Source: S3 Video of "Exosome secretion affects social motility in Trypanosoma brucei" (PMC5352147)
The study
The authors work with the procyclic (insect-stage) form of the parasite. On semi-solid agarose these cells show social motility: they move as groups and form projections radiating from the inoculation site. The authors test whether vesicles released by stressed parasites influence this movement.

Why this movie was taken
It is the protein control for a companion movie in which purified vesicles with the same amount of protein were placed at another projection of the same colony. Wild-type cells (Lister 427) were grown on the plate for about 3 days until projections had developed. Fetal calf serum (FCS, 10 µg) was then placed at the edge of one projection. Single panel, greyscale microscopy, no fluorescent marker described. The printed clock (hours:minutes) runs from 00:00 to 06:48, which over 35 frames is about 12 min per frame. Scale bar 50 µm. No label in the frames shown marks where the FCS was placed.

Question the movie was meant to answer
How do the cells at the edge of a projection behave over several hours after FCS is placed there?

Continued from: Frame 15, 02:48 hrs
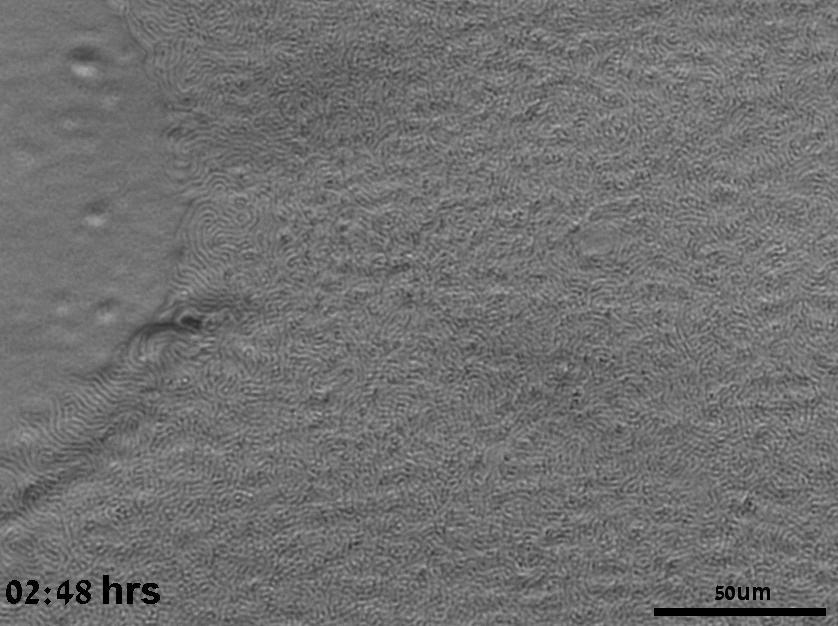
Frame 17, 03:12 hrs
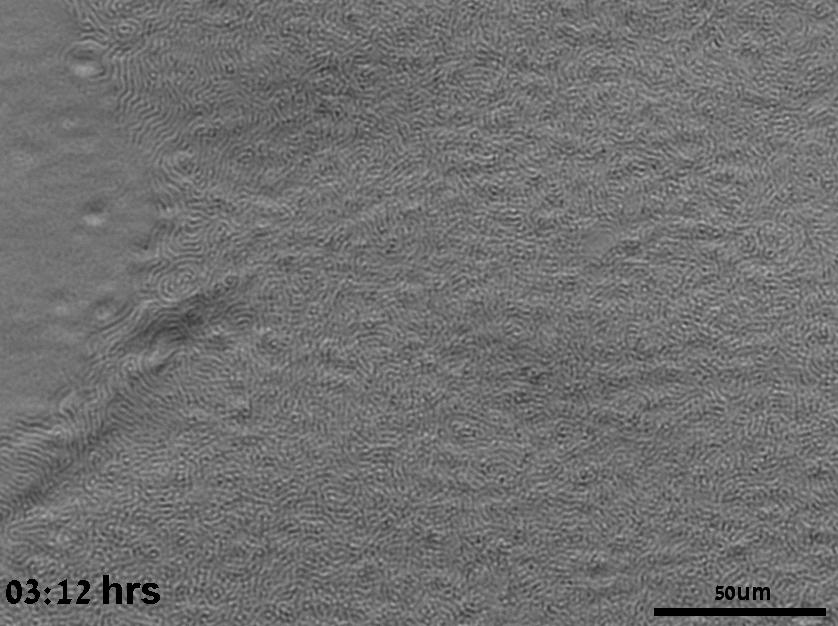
The parasites are advancing along most of the rim, with stretches taking turns. The top of the upper rim led by 03:00, while the middle largely held and the lowest rim slackened by a few micrometres; by 03:12 the middle had gained about 5–10 µm and the lowest rim had recovered. The topmost rim's total gain is roughly 12–16 µm, and its cells now press against an agarose mark that they had not touched. Beside the crease, cells have pushed out about 12 µm and are reaching another mark, while the marks themselves stayed put.

The crease now lies inside the community, with a strip of cells ahead of it. Its dark core has stayed in place as the rim passed, and so has the dark band behind the lower rim. This landmark test shows that the front has crossed relief in the agarose without being held there for long, so such relief is not a lasting barrier to spread.

Files here rearranged again, including a new whorl near the rim, which fits swimmers turning back at the border. After more than three hours, avoidance remains absent.

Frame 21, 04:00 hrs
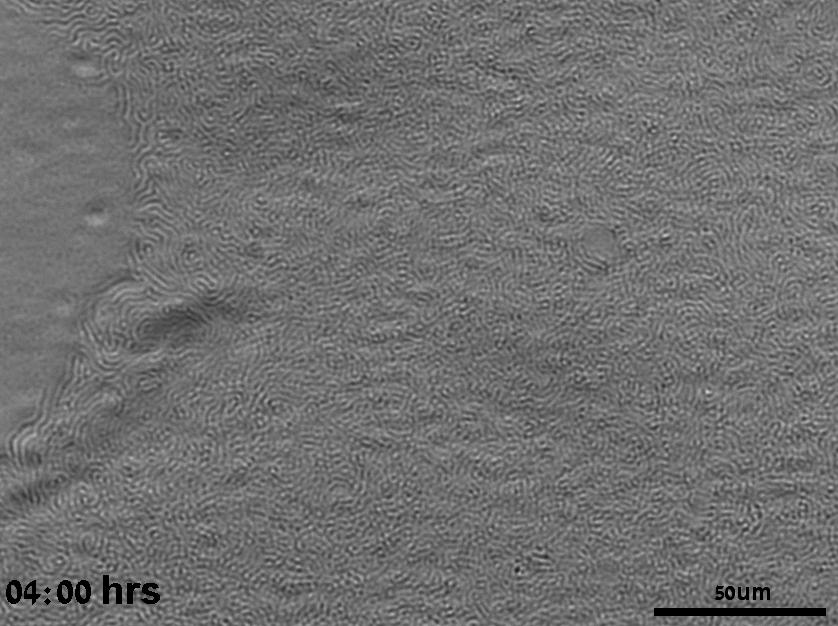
The parasites are still spreading, but net progress has slowed: over 48 minutes the middle rim has filled its hollow by only about 7 µm, and the rim beside the upper agarose mark has held. Farther up, cells have gained roughly 10 µm or more, mostly late in the interval, passing alongside that mark. The slowing may reflect a film that is thinning or harder to extend, though lateral redistribution could also explain it.

At the crease, cells formed a small rounded lobe by 03:36, withdrew by 03:48 and by 04:00 had built a larger one, with arched files wrapping the dark core. This repeated probing fits swimmers crowding against a yielding film boundary. The core and the band below it stayed put and kept much the same darkness while the cells rearranged, as expected of surface relief beneath them.

The lowest rim also pulsed: it drew back by 03:24, regained its 03:12 position by 03:36, and by 04:00 sat up to about 5 µm behind it again. These setbacks are short and local while neighbouring cells advance, so coordinated avoidance is still absent.

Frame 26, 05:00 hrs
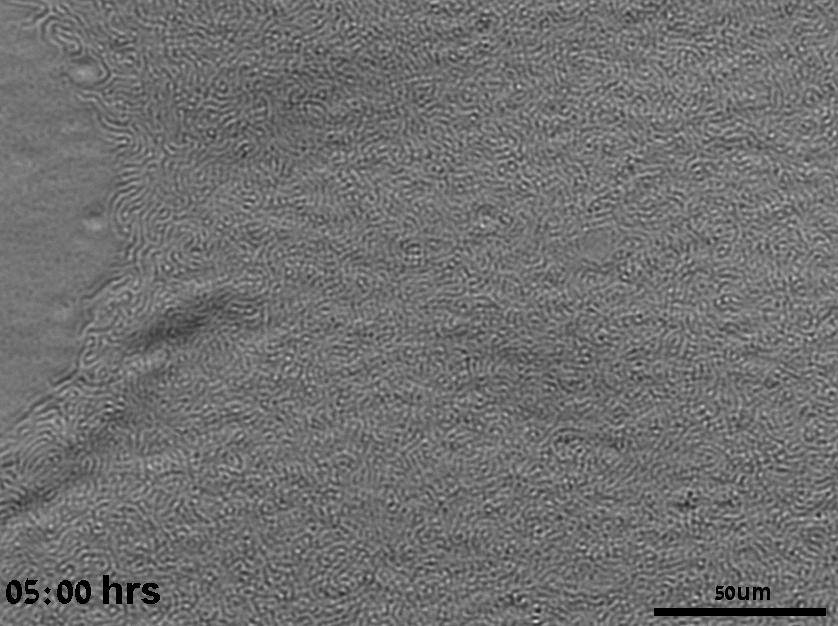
The parasites keep probing the film edge, but net gain stays low. Over an hour the upper and middle rims have moved about 6–8 µm, a distance the early front covered in one 12-minute interval. The upper front now partly surrounds the mark it had been passing, so that feature again slows or deflects cells without stopping them.

The lower flank pulsed instead. By 04:36 cells had pushed out a broad strip of fine parallel files, by 04:48 they had withdrawn roughly 7 µm, and by 05:00 they had regained most of it. The lobe by the dark core collapsed into a whorl and partly re-formed. Swimmers probably stretch the film outward and let it relax when they turn back; in other colonies cells halted at the border do reverse into the interior (PMC7987620).

Through these pulses the dark band behind the flank and the core beside the lobe keep their places, so the moving strip can be read against fixed relief. The recovery of the lowest rim leaves no sustained avoidance.

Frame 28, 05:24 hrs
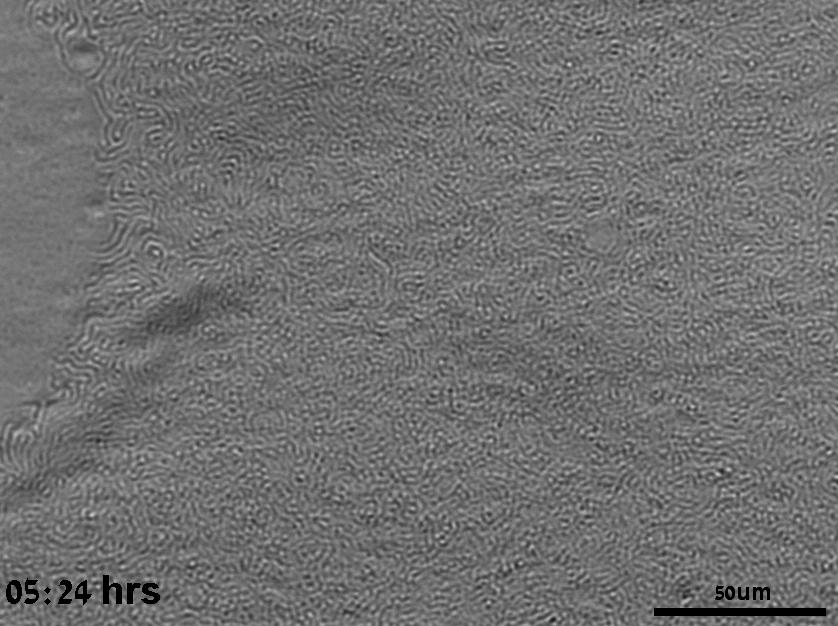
The parasites keep gaining ground by filling hollows. The concave rim above the dark core moved out by roughly 7–9 µm, mostly by 05:12, and then largely held. The middle rim has gained about 5 µm, bringing cells up to the lower agarose mark, and at the upper mark a slender file now curves around its outer side. All marks shifted together by about 3 µm after 05:12, which these estimates allow for.

The lower flank reorganised without clear net advance. The cells lying along its border were replaced at 05:12 by fringed files meeting it steeply, and by 05:24 these had become arched files and a tight curl at the lowest corner. Outward-pointing files without progress further weaken my idea that orientation sets the push; film resistance probably matters too.

The core moved with the agarose marks rather than with the rearranging cells, supporting surface relief. No stretch shows sustained withdrawal.

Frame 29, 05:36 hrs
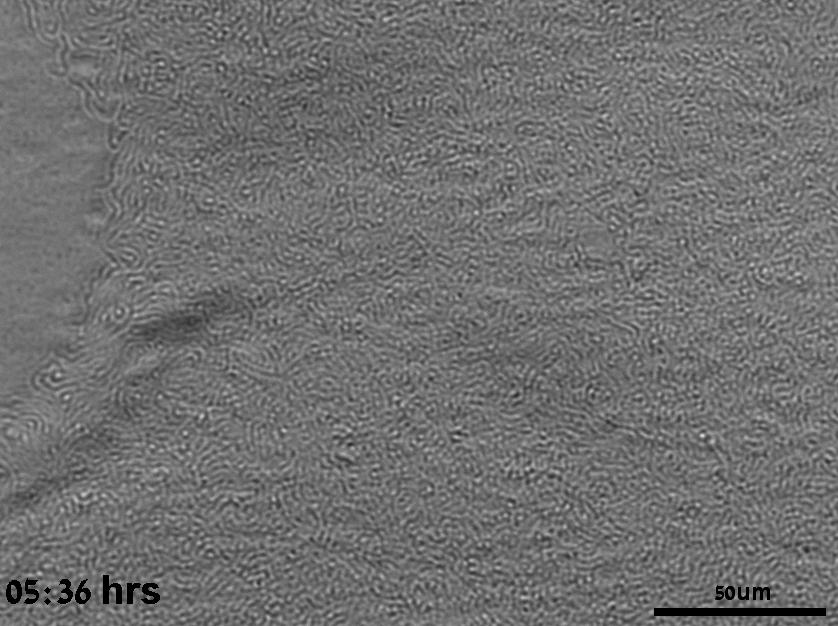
The parasites have started another outward pulse on the lower flank. In the lowest corner, the curl and arched files of 05:24 have given way to a broad strip of fine, nearly parallel files around a new whorl, and the rim there has gained roughly 6–10 µm. A small rounded lobe just above it has moved out by about 5 µm. The upper rim has crept about 4–5 µm and now encloses the upper agarose mark, while the middle has largely held. The marks drifted by perhaps 2–3 µm.

The dark band behind the strip and the core above it have not moved or clearly deepened during this pulse. The relief therefore does not report a change in film thickness, and what changed is the cells: they have swung from arches into a side-by-side strip facing the agarose. That fits swimmers crowding the border together, although reorientation after the film yielded is equally possible.

No rim shows sustained withdrawal. Earlier pulses relaxed within an interval or two, so this gain may not last.

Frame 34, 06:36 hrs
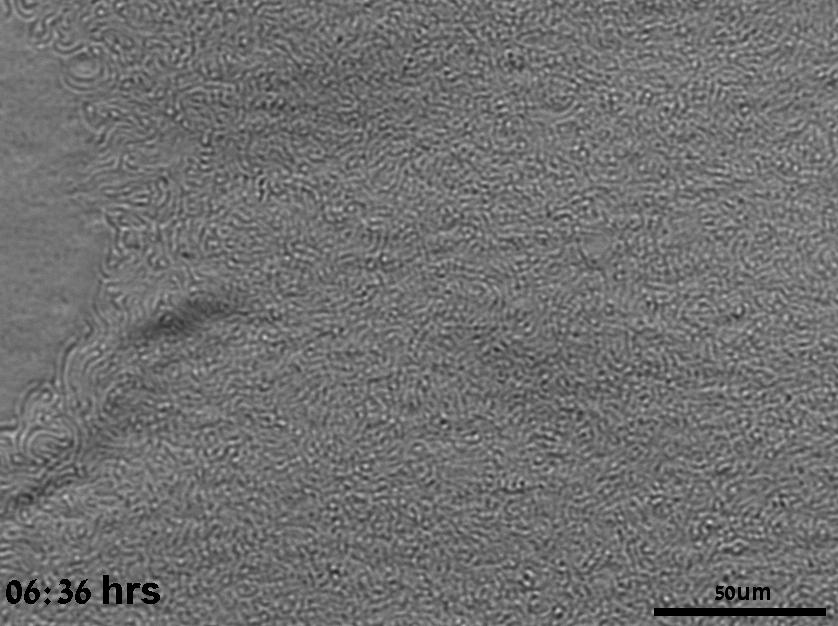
The parasites keep pulsing at the film edge, but this hour brings little net ground. The middle rim drew back by roughly 5 µm around 06:00, uncovering the lower agarose mark, then recovered by 06:12 and has since largely held. The upper rim has crept forward by a few micrometres, and cells now ring the upper mark in concentric files.

In the lowest corner, the strip of fine parallel files lasted for several intervals, longer than I expected, but by 06:36 it has given way to a tight whorl and looping files, with the rim just above the corner about 5–9 µm behind its 05:36 position. The whorl is what swimmers turning back from the border would leave, and the film probably relaxed as their outward push weakened. The dark band and core stay put beneath the rearranging cells, as surface relief should.

The corner's recovery is still untested, but neighbours hold, so coordinated avoidance remains absent.

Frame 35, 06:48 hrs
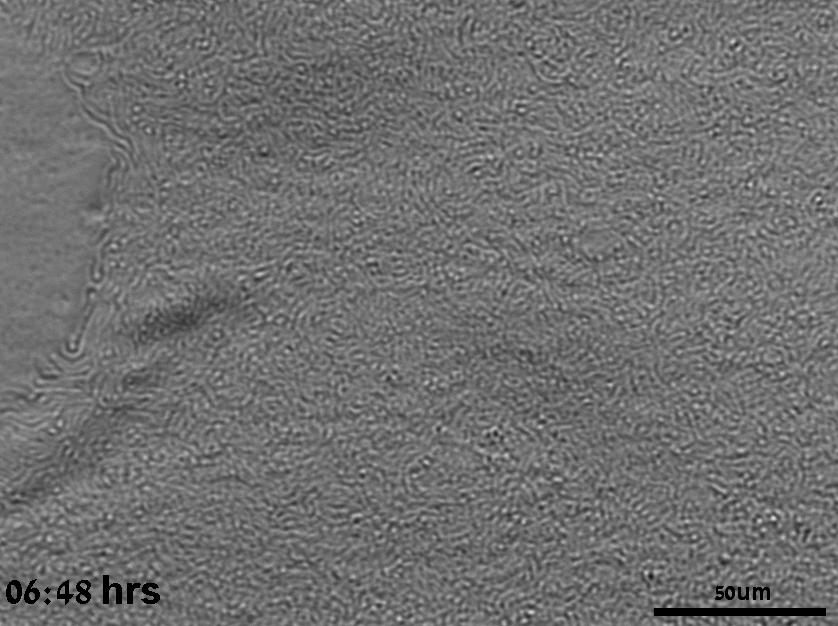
The parasites have recovered the lowest corner, the test left open at 06:36. The whorl there has given way to a fringe of parallel files meeting the rim steeply, and the edge has moved out by roughly 5–9 µm, probably as swimmers push outward together again.

Between the two agarose marks, cells have instead drawn back by about 4–8 µm. The blunt, outward-pointing files are gone, and slender cells now line a smoother concave border, probably because the film relaxed as swimmers turned inward. The lower mark lies at the bare edge again. The movie ends before this setback can be tested, but neighbours advanced.

Over nearly seven hours the deepest part of the bay has advanced about 100 µm, nearly half of it in the first hour, and the community has covered almost nine-tenths of the agarose that was bare at the start. It then pulsed with little net progress. It shows no sustained, coordinated avoidance after serum addition. Without the serum's position or an untreated edge, subtler effects, including on the later slowing, cannot be excluded.

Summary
Procyclic trypanosomes swim with an attached flagellum and move as a crowded community in a thin fluid film on the agarose. Crowding, rather than loss of individuals, shapes the front: files of neighbours align, turn back at the rim and rearrange within 12 minutes. Swimmers coming from behind probably push the film outward, while surface tension and wetting set where it yields. In other colonies, cells do stop at the fluid border with the flagellar tip outward, line up like a palisade and later reverse (PMC7987620).

The deepest bay advanced about 45–50 µm by 01:00, 70–75 µm by 02:12, 95 µm by 04:00 and 100–110 µm by 06:48. Bare agarose in view fell from about 13,800 to 1,800 µm². Progress came in alternating local pushes, with the bay filling early. Local setbacks (00:36, 02:36, 06:00) recovered, usually within one or two intervals. After 04:00 pulsing brought little net gain.

The dark core and the band behind the lower rim are marks already present on bare agarose at 00:00. They kept their position while cells passed over them, so they are fixed surface relief and do not report film thickness or streams of cells.

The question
After FCS was placed, edge cells kept spreading together and showed no sustained, coordinated avoidance of the agarose ahead. The advance is plain from 00:00 through 01:00 and 02:12. The broadest withdrawal, at 02:36, reversed by 02:48; the lowest corner retreated by 06:36 and recovered by 06:48. The last setback, between the marks at 06:48, is untested.

The companion vesicle movie, on the same clock, shows what retreat looks like: its cells also spread for about two hours, then withdrew until roughly a third of the area they first covered remained. No comparable withdrawal occurs here, which argues against added protein alone causing retreat. The early advance is common to both movies, so the later hours carry the contrast.

The movie answers the question partly. It does not show the serum's position or repeats. A labelled spot in another movie of the study leaves relief on the agarose, so the dark relief here could mark the serum, but that is a guess. Weak attraction, a contribution to later slowing, or a response outside the field cannot be excluded.

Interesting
1. The front slowed from about 45–50 µm in the first hour to roughly 4 µm per hour after 04:00. The slowing is clear at the bay; its cause is not. An untreated projection tip in another movie of the study advanced about 120 µm in its first hour and kept near 80 µm per hour to the end of its five hours, so time on the microscope alone need not stop a front. But a bay is not a tip: in other colonies the troughs between projections mostly stay in place (PMC7987620). Filling a concavity, a drying film, depleted supply or serum could contribute. Untreated bays at this magnification, with humidity and film thickness measured, would separate these.

2. Neighbouring stretches pushed, relaxed and swapped roles without fixed leaders. This may be collective pressure against an elastic film boundary. I am confident of the pulses, but only moderately of the mechanism. Fast imaging of sparsely labelled cells, motility mutants and altered agarose wetness would test it. Procyclic cells also acidify their surroundings, and early forms migrate away from acid (PMC8807625), so pH imaging and cAMP-signalling mutants would test for sensing.

3. The community crossed surface marks and dark relief, sometimes wrapping around them in temporary files. Relief may steer swimmers without blocking spread. Passage is clear, because the same relief lies ahead of the cells at 00:00 and beneath them from about 03:00; steering is only a guess. Patterned agarose, surface profiling and cell tracking could test it.

